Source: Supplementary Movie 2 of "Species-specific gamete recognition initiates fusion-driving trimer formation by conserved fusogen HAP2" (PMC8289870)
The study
The authors mix plus and minus mating-type gametes, wild type or mutant, and examine how contact between gametes relates to the state of the membrane protein HAP2 on minus gametes. Each gamete has two cilia; between them, activated gametes put out a thin membrane protrusion, the mating structure.

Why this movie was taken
It is part of the characterisation of the HAP2 mutant fh1fh2fh3, in which the hydrophobic residues of all three fusion helices are changed to alanine. Mutant minus gametes were mixed with wild-type plus gametes and filmed live with a 100x phase-contrast objective. Single panel, greyscale, no fluorescent marker; no label shows which cell is plus or minus. Printed scale bar 5 µm. 9 frames; the time between frames is not stated. The identification rests on the file caption and order; the frames have no genotype label.

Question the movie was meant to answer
How do the apical ends of a mutant minus gamete and a wild-type plus gamete behave towards each other while their cilia move?

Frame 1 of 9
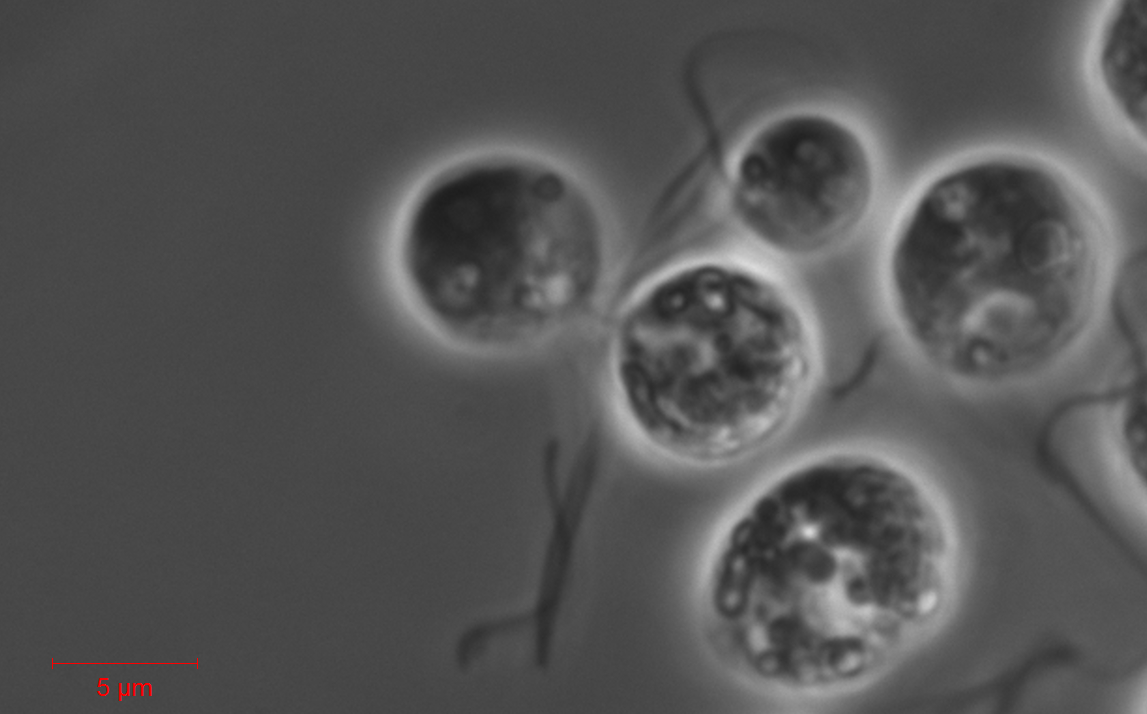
Chlamydomonas gametes find each other with their cilia and then fuse at their apical ends. From other work, plus and minus agglutinins stick the cilia together, and the resulting cAMP signal makes the gametes shed their walls and erect mating structures between the ciliary bases. FUS1 on the plus structure and its minus partner MAR1 dock the two membranes (PMC8777248). HAP2, a class II fusogen on the minus structure, then inserts its fusion helices into the plus membrane and merges the two. Replacing the hydrophobic residues of those helices should weaken that insertion, so the experiment asks whether docking survives when this step is impaired.

Here two rounded gametes face each other across a gap of roughly a micrometre, and a faint strand lies in it. It is probably the joined mating structures, though a single still cannot show attachment. Cilia extend from this junction in two groups, one past the small neighbouring cell and one away on the opposite, open side. There shafts lie together and cross, as expected if cilia adhere, but one of the crossing shafts has a blunt end lying free, short of both cells, so it need not belong to this pair. The two bodies remain separate, each with its own outline and contents, so they have not merged into one cell. Which one is minus cannot be told.

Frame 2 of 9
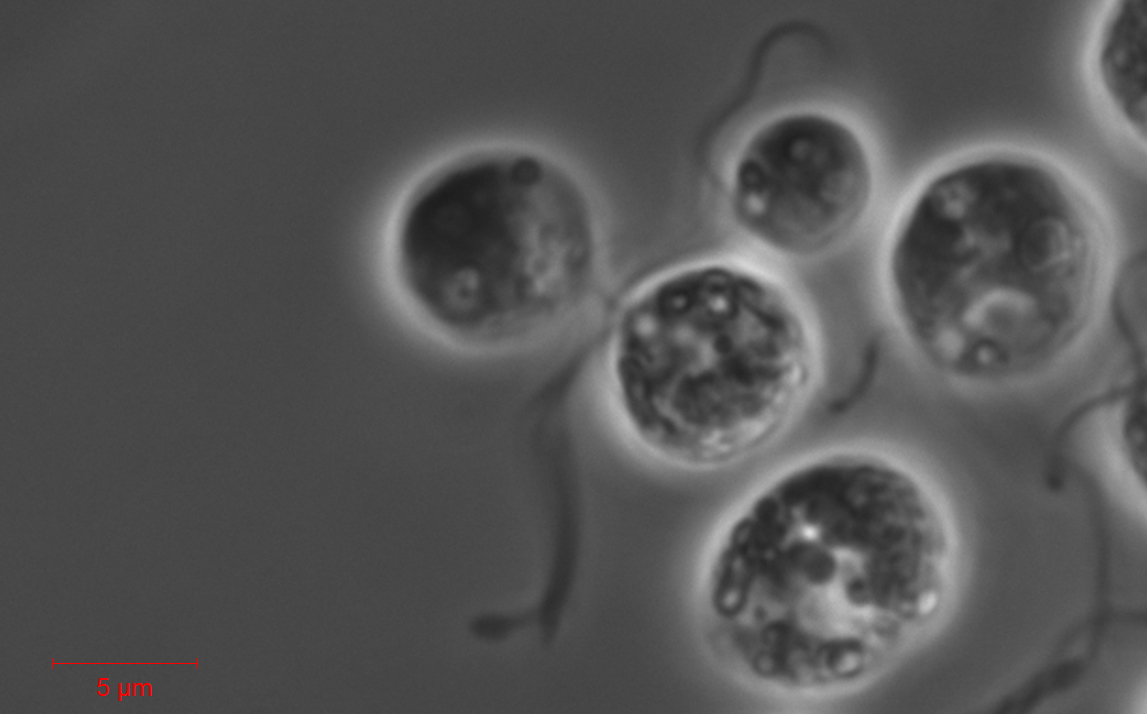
The two gametes keep their apical ends together while their cilia move, the first dynamic sign that something physical may link them. The ciliary group on the open side has swung and bent. The shafts that crossed in the last frame now lie together for much of their length as one thicker, curved bundle, still hooked at one end, as expected if agglutinins hold cilia side by side. Past the small neighbour, the arched cilium has taken a new curve, and its near end can be followed to that cell's margin. It may therefore be the neighbour's own cilium, or include it, instead of belonging only to the pair.

The left gamete rolls counterclockwise by roughly 13°, carrying its granules with it, while its outline shifts only about 0.1–0.2 µm, probably because the cilia pull on it. Its partner barely moves. A short, faint strand still spans the narrow gap between them. This fits docked mating structures acting as a flexible tether, but one small movement cannot exclude cells held together by their cilia alone. The bodies show no sign of merging.

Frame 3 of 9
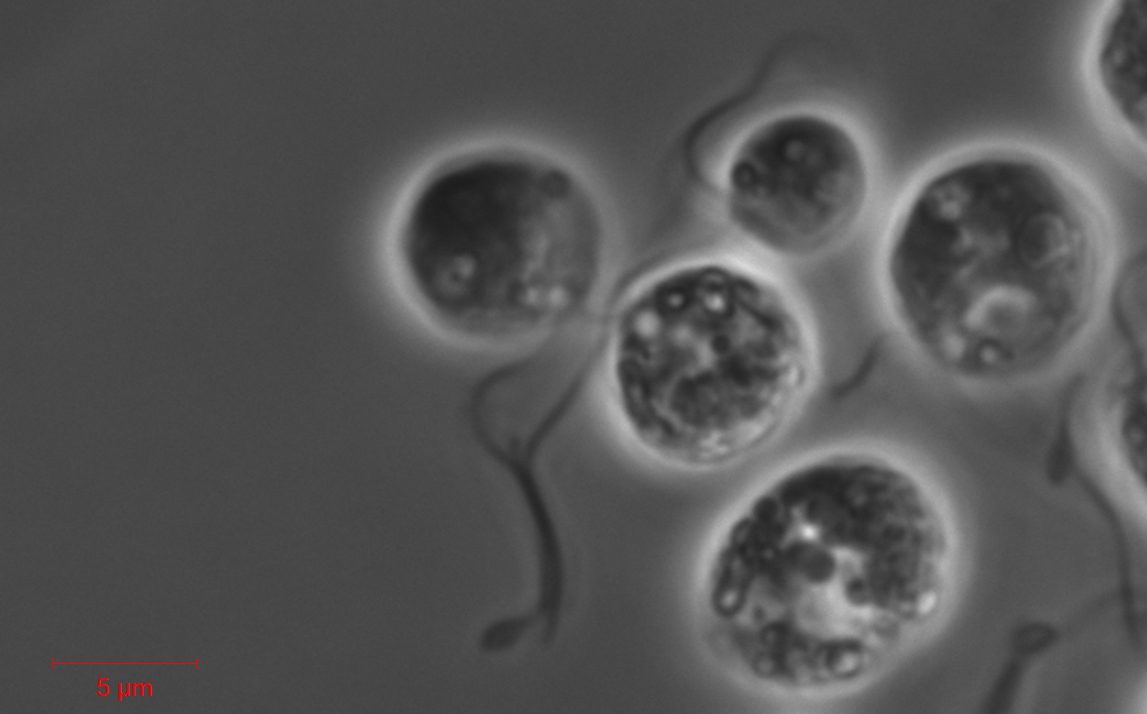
Cilia of the two partners come together along their outer parts while their bases stay free to bend. One shaft bows out from beneath the left gamete, another runs straight from beside its partner, and they meet about 5 µm away in a Y whose stem continues as one thick bundle. A short spur with a free end stands at the fork, so the bundle probably holds a further ciliary shaft as well. The convergence strengthens the reading that agglutinins join cilia from different cells. The proximal left shaft has bent sharply outward, while the distal bundle has moved much less.

The left gamete has rolled clockwise by roughly 15–20°, undoing the previous frame's opposite turn and going a few degrees beyond it. Its granules move together, so this is whole-cell rocking, probably driven by its cilia. Its partner hardly moves. A thin strand still crosses the gap, now appearing slightly longer and more level, as a flexible docked junction would if it acted as a pivot. Cilia bridging the cells could also limit separation, so docking remains an inference. Both bodies keep separate outlines, with no visible fusion.

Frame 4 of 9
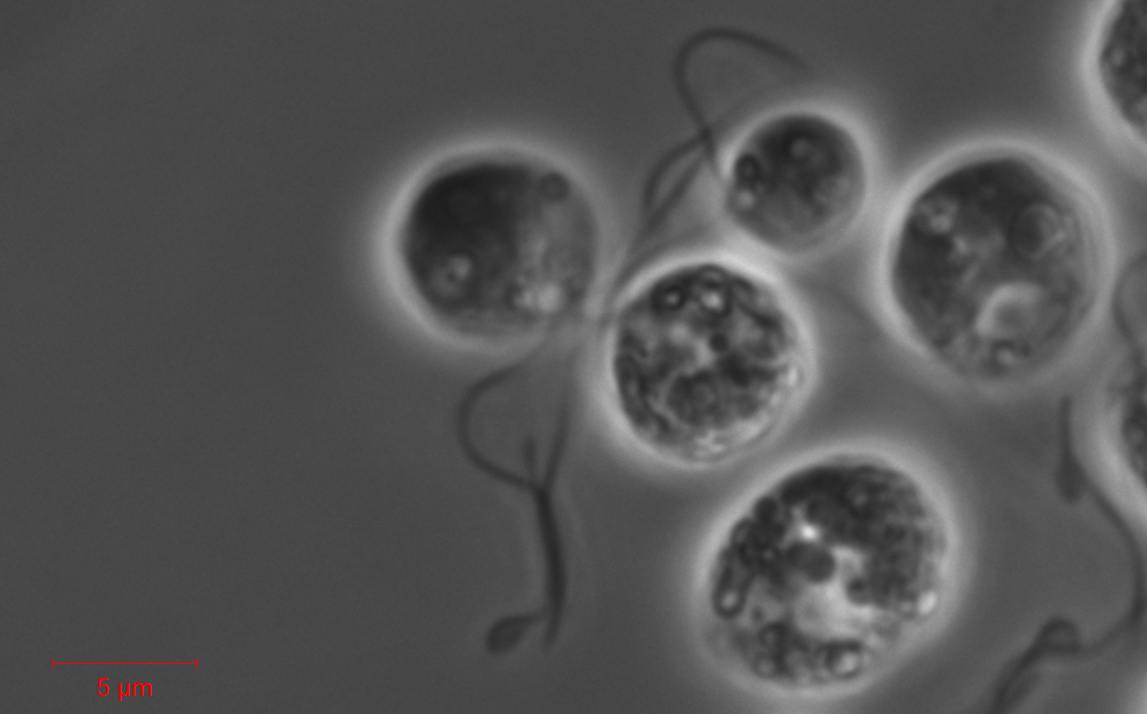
Cilia keep moving on both sides while the apical ends stay together, so the link between the gametes is tolerating pull. On the side next to the small neighbour, two shafts leave the junction, bow apart and meet about 6 µm out at the base of an arc that has swung over that neighbour. The arc, however, runs straight on through the meeting point to the small cell's margin. It may thus be that cell's own cilium, with the pair's cilia touching or crossing it, so three cells may be engaged here through agglutinins.

On the open side the fork has moved roughly 1 µm toward the tips, while the hooked end is nearly still. The stretch where the partners' shafts lie together therefore looks shorter, as if bending of the proximal shafts had peeled the cilia partly apart. The short spur at the fork now stands out more and is probably a free ciliary end.

The left gamete turns only slightly, and its partner shifts about 0.1 µm. The narrow gap persists with faint material across it, consistent with docking without fusion, though adhering cilia could still help hold the cells.

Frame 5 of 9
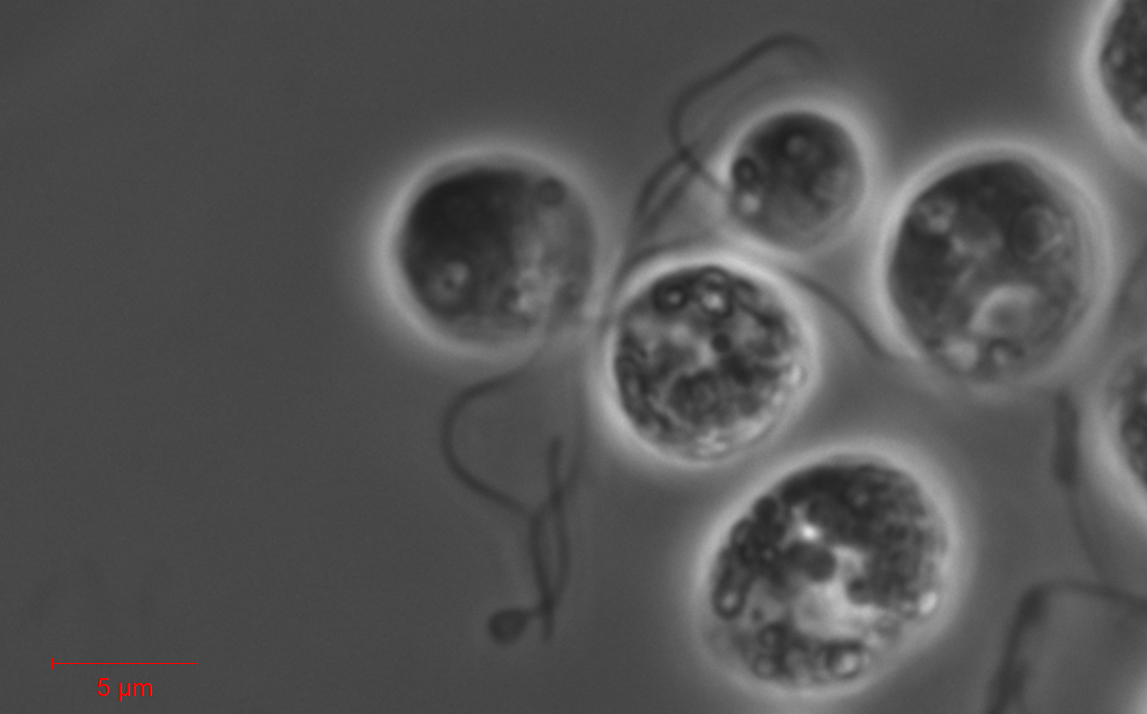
The bundle on the open side comes apart and shows that it holds a third ciliary shaft besides the partners' two. The spur at the fork has lengthened to about 2 µm and continues past it as a separate curved shaft, leaving a narrow space before it rejoins the others near the hooked end. The partner's shaft crosses it on the way to meet the left gamete's shaft, which bows further out. The third shaft has thus probably slipped or peeled away from the partners' cilia, although rotation of a twisted bundle could also reveal the space. The partners' own shafts still meet at the fork.

Beside the small neighbour, the arched cilium again runs through the crossing to a short segment ending at that cell, as would be expected if it were the neighbour's own cilium crossing those of the pair. Another cilium is now clear along the partner's upper edge, reaching toward the large neighbour; its owner is unclear.

The left gamete shifts and rolls slightly, its partner stays put, and faint material still spans the gap. The spacing is unchanged, without fusion, but loosening of a third shaft says little about what holds the two bodies together.

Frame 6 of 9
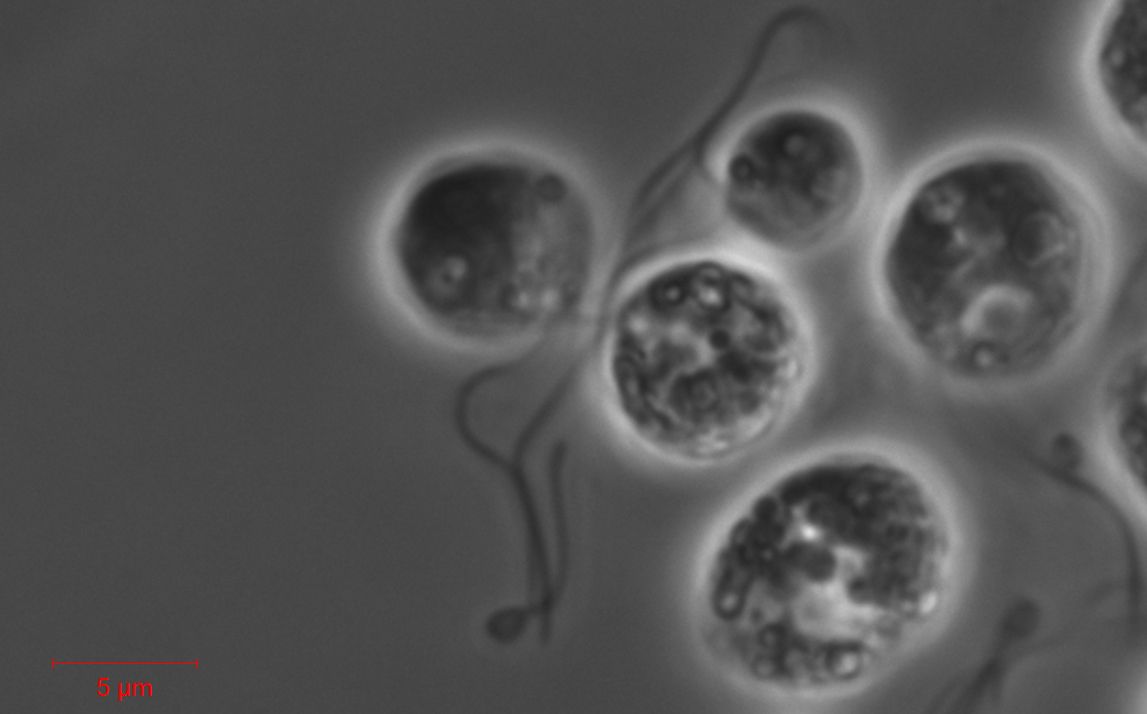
The partners' cilia swing and re-pair on the open side while the gap between the gametes hardly changes. The partner's shaft swings toward the left gamete's curved shaft. Their meeting point moves almost 2 µm back toward the cells, and beyond it they run as one thick strand, as if agglutinin contacts had zipped up, though overlap could look the same. The third shaft is now separate over about 5 µm, joined to them only near the hooked end, which it continues into, and its free end points back toward the cells. Two gametes have four cilia, and one shaft from each here plus the two beside the small neighbour would account for them. This extra one is therefore probably a detached cilium or another cell's, unless its base lies out of focus.

Beside the small neighbour, the arched cilium straightens and its tip rises about 1 µm, with a short end still reaching that cell. The cilium above the partner is no longer visible.

Both gamete bodies shift only slightly, and faint material persists between them. Such strong ciliary rearrangement with so little apical separation fits docking without fusion, although ciliary adhesion could also restrain the cells.

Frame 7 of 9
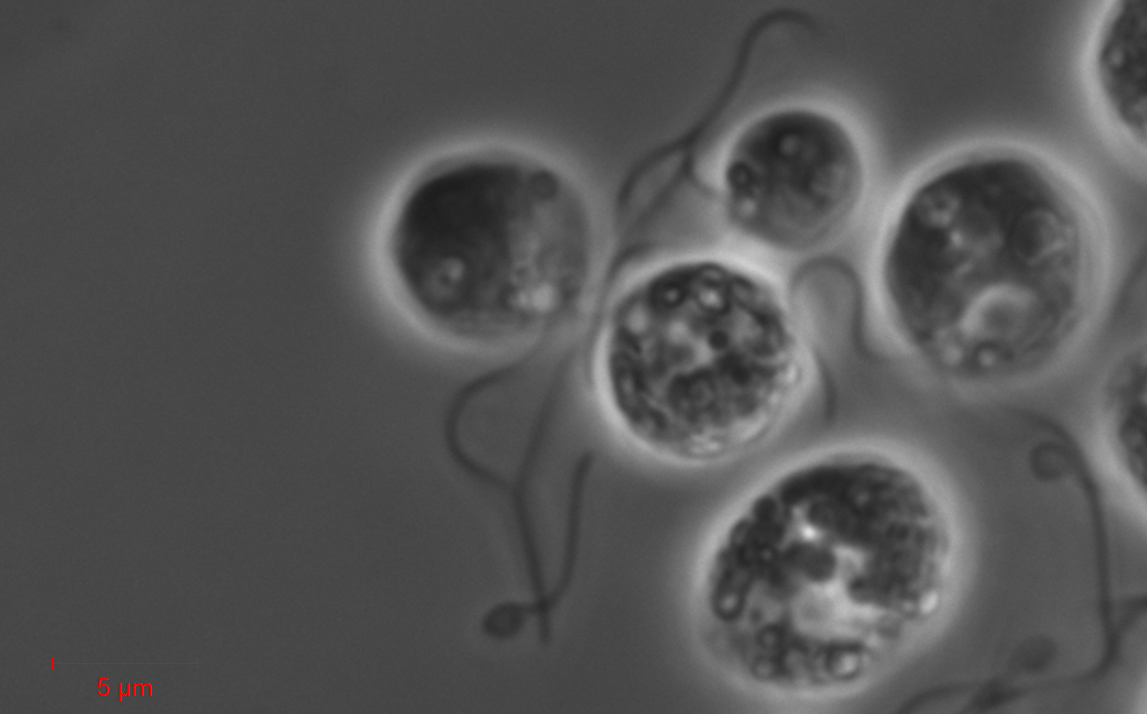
The two gametes stay together as the ciliary adhesions are strained again. On the open side, the left gamete's shaft bows further out and the fork retreats about 1 µm toward the tips, undoing part of last frame's apparent zipping. The third shaft swings its free end roughly 1 µm outward but stays joined near the hooked end, which barely moves. Adhesion thus probably holds best there, while bending opens the more proximal contacts.

Beside the small neighbour, the two shafts spread into a clear loop before meeting again, so they are separate cilia that touch or cross there. An arched cilium reappears between the partner and the large neighbour, and a short segment shows along the partner's far edge; their owners remain unclear.

The left gamete shifts about 0.1–0.2 µm while its partner moves less, so the gap is nearly constant. The large cell beyond the partner is still, so this is not movement of the whole field. The spacing fits an apical tether, although the material across the gap is now harder to resolve and a dark line running lengthwise through it could be a cilium. The bodies remain separate, without visible fusion.

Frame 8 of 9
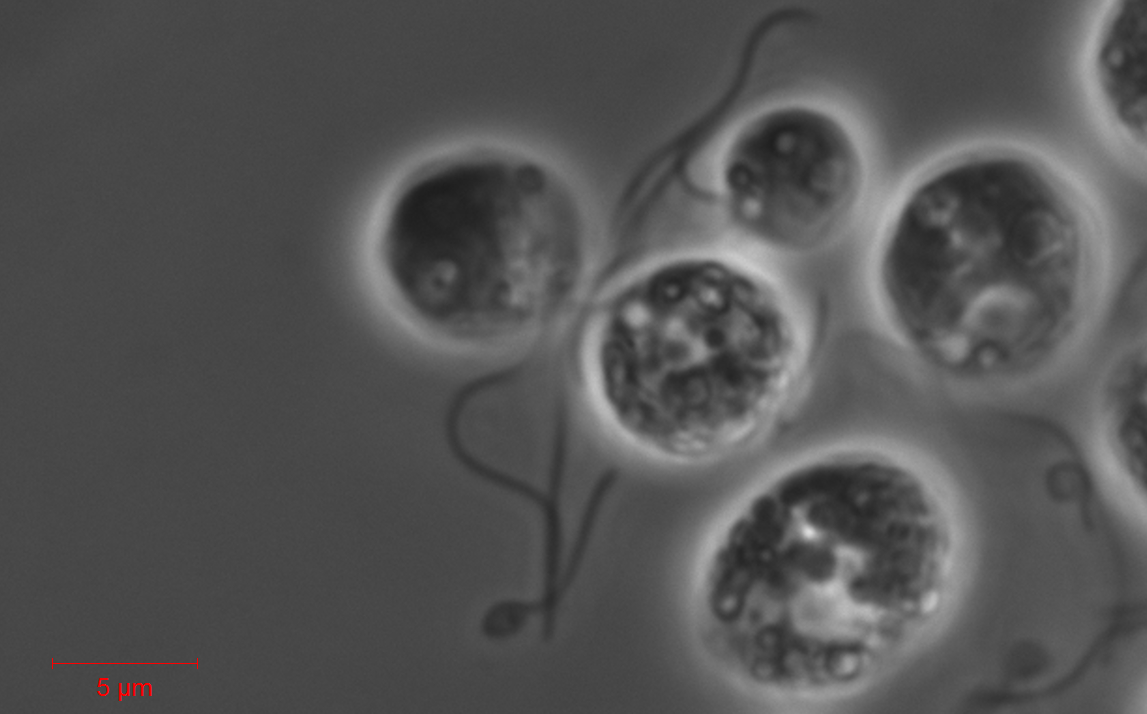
The gametes keep their apical ends close while their cilia continue to pull and slide. On the open side, the partner's shaft straightens and swings about 1 µm toward its own cell body, and the left gamete's shaft stretches across with it, so their meeting point follows. The cilia therefore stay engaged there, probably through agglutinins, instead of peeling apart as they did last frame. The separate stretch swings its free tip another 1 µm or so outward, pivoting on the nearly still distal contact.

Beside the small neighbour, the loop narrows as the two shafts become more parallel, and the short end curves against that cell.

The left gamete moves about 0.3 µm outward and rolls back a few degrees; its partner follows by about 0.2 µm, leaving the gap nearly constant. A faint strand across it is clearer again, so its fading last frame was probably a change of focus, not loss of the link. This fits docked mating structures, although the cilia could also pull both cells along. The bodies remain unfused.

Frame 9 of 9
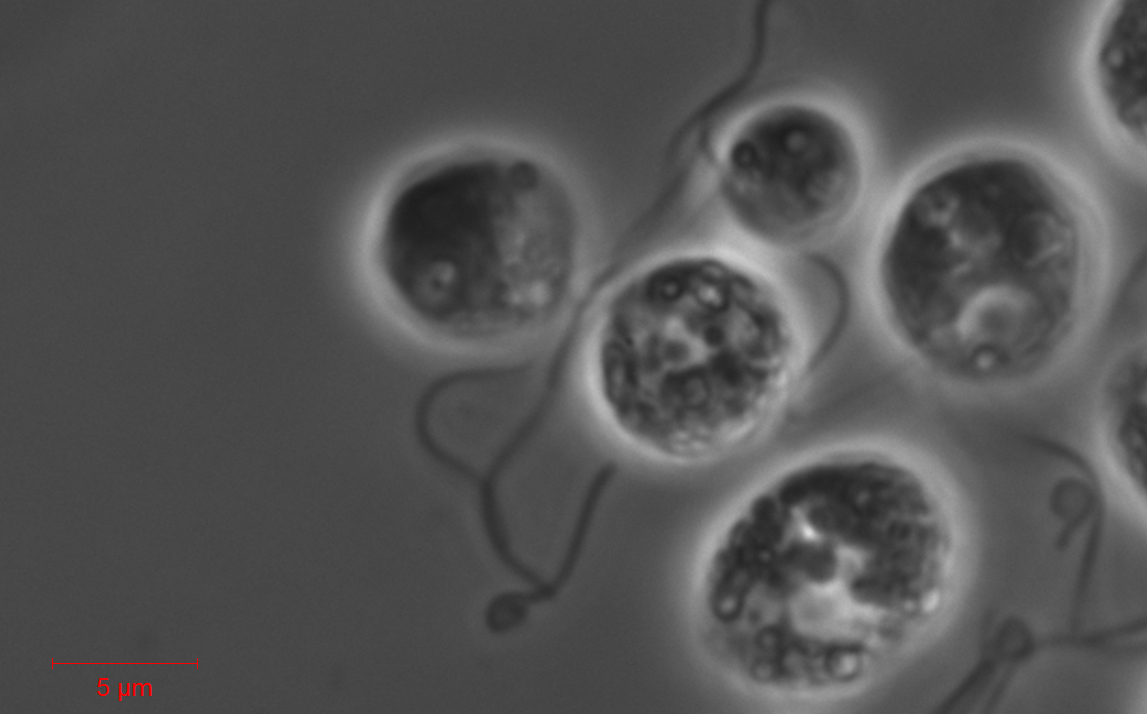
The gametes remain paired through the strongest ciliary swing so far. On the open side the fork sweeps about 2 µm outward, and the partner's shaft bends after it. The bundle beyond the fork bows, and the end that projected past the distal contact disappears, as if that cilium were drawn back. The contact itself and the third shaft's free end move only a few tenths of a micrometre, so adhesion there probably anchors this network.

Beside the small neighbour, the pair's shafts fade partly out of focus, their meeting point has shifted outward along the arched cilium, and that cilium now stretches further away. The neighbour rolls clockwise by about 10°, probably because the cilium reaching its margin pulls on it, whether its own or one attached to it.

The left gamete moves about 0.2 µm away and rolls back slightly while its partner stays nearly still, so the gap widens only a little. A ciliary shaft can now be followed lengthwise through the whole gap, joining the cilia of the two sides. It may be the partner's two cilia leaving its apex in opposite directions, and some of the "strand" seen earlier may have been cilium rather than mating structure. Across nine frames, persistent apical proximity without visible fusion fits docking with HAP2 impaired, but does not prove a membrane link.

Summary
*Chlamydomonas* gametes first adhere by agglutinins on their cilia, then dock mating structures through FUS1 and MAR1 (PMC8777248). HAP2 then drives membrane fusion. In this mutant HAP2's fusion helices lack their hydrophobic residues, so docking and fusion might separate. Minus gametes with any single helix mutated still adhere by their mating structures after ciliary contacts are disrupted (PMC6170185). The frame interval is unknown, so times are frame numbers.

In frame 1 two gametes sit with their presumed apical ends about 1 µm apart, with cilia on both sides. By frame 3 one shaft from each gamete converges on the open side into a thick bundle. A third shaft with a free end, lying in that bundle from the start, separates in frames 5–6 and then swings out. The partners' own shafts pair closer to the cells in frame 6, partly open in frame 7, and swing about 2 µm by frame 9. The contact with the third shaft moves least. The left gamete rocks about 13° one way in frame 2 and back in frame 3, then slowly turns the first way again, by about 10° to frame 9. From first to last frame its outline moves about 0.7 µm and its partner's about 0.5 µm in the same direction, so their spacing changes only a little. The large cell beyond the partner hardly moves. Neither gamete visibly fuses.

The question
The movie answers partly. The facing ends stay close in all nine frames while their cilia bend, bundle and separate, and the cells remain separate. Frames 6–9 show this best, because the partners' own shafts rearrange most while the gap barely changes. This fits the caption's description of a pair attached by mating structures, without fusion when HAP2 is impaired.

It does not prove attachment. In the paper's movie of *fus1* plus gametes, captioned as failing to attach, one adhering pair also keeps its centre-to-centre distance within about 4% from frame 4 to frame 24. Ciliary adhesion alone may therefore hold bodies close, so steady spacing cannot separate the two cases. The faint strand in frames 1–8 may partly be cilium, as frame 9 suggests. Genotype, mating type and HAP2 itself are not visible.

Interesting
First, the open side holds an extra shaft. It ends freely near the cells and continues, beyond the distal contact, into a hook in frame 1, a rounded knob in frame 3 and a ring-like end by frame 9. Its apparent length without the end is about 10 µm in frame 1 and under 6 µm in frame 9, as expected if it coils up, though hooked and swollen ends are known too: gamete activation enlarges ciliary tips (PMC8777248). Loose rods also lie among the *fus1* gametes. It is probably a detached cilium or another cell's. I am confident of the shape, unsure of the origin. Tubulin and membrane labels, or electron microscopy, would distinguish coil from swelling.

Second, the distal contact stays nearly still while the proximal fork slides. Adhesion may be strongest toward the tips, where adhering gametes also shed vesicles carrying part of the plus agglutinin gene product (PMC4362204), though the extra shaft sticking to the glass could also anchor it. Confidence is low to moderate. Agglutinin labelling, and repeating the mixture away from a surface, would test this.

Third, the arched cilium beside the small neighbour runs to that cell's margin, and the cell rolls in frame 9. It may be the neighbour's own cilium adhering to those of the pair, so three cells could be linked by cilia, as in early agglutination. Overlap is possible, so confidence is moderate. Differently labelled plus and minus gametes, followed in three dimensions, would show whose cilia touch.

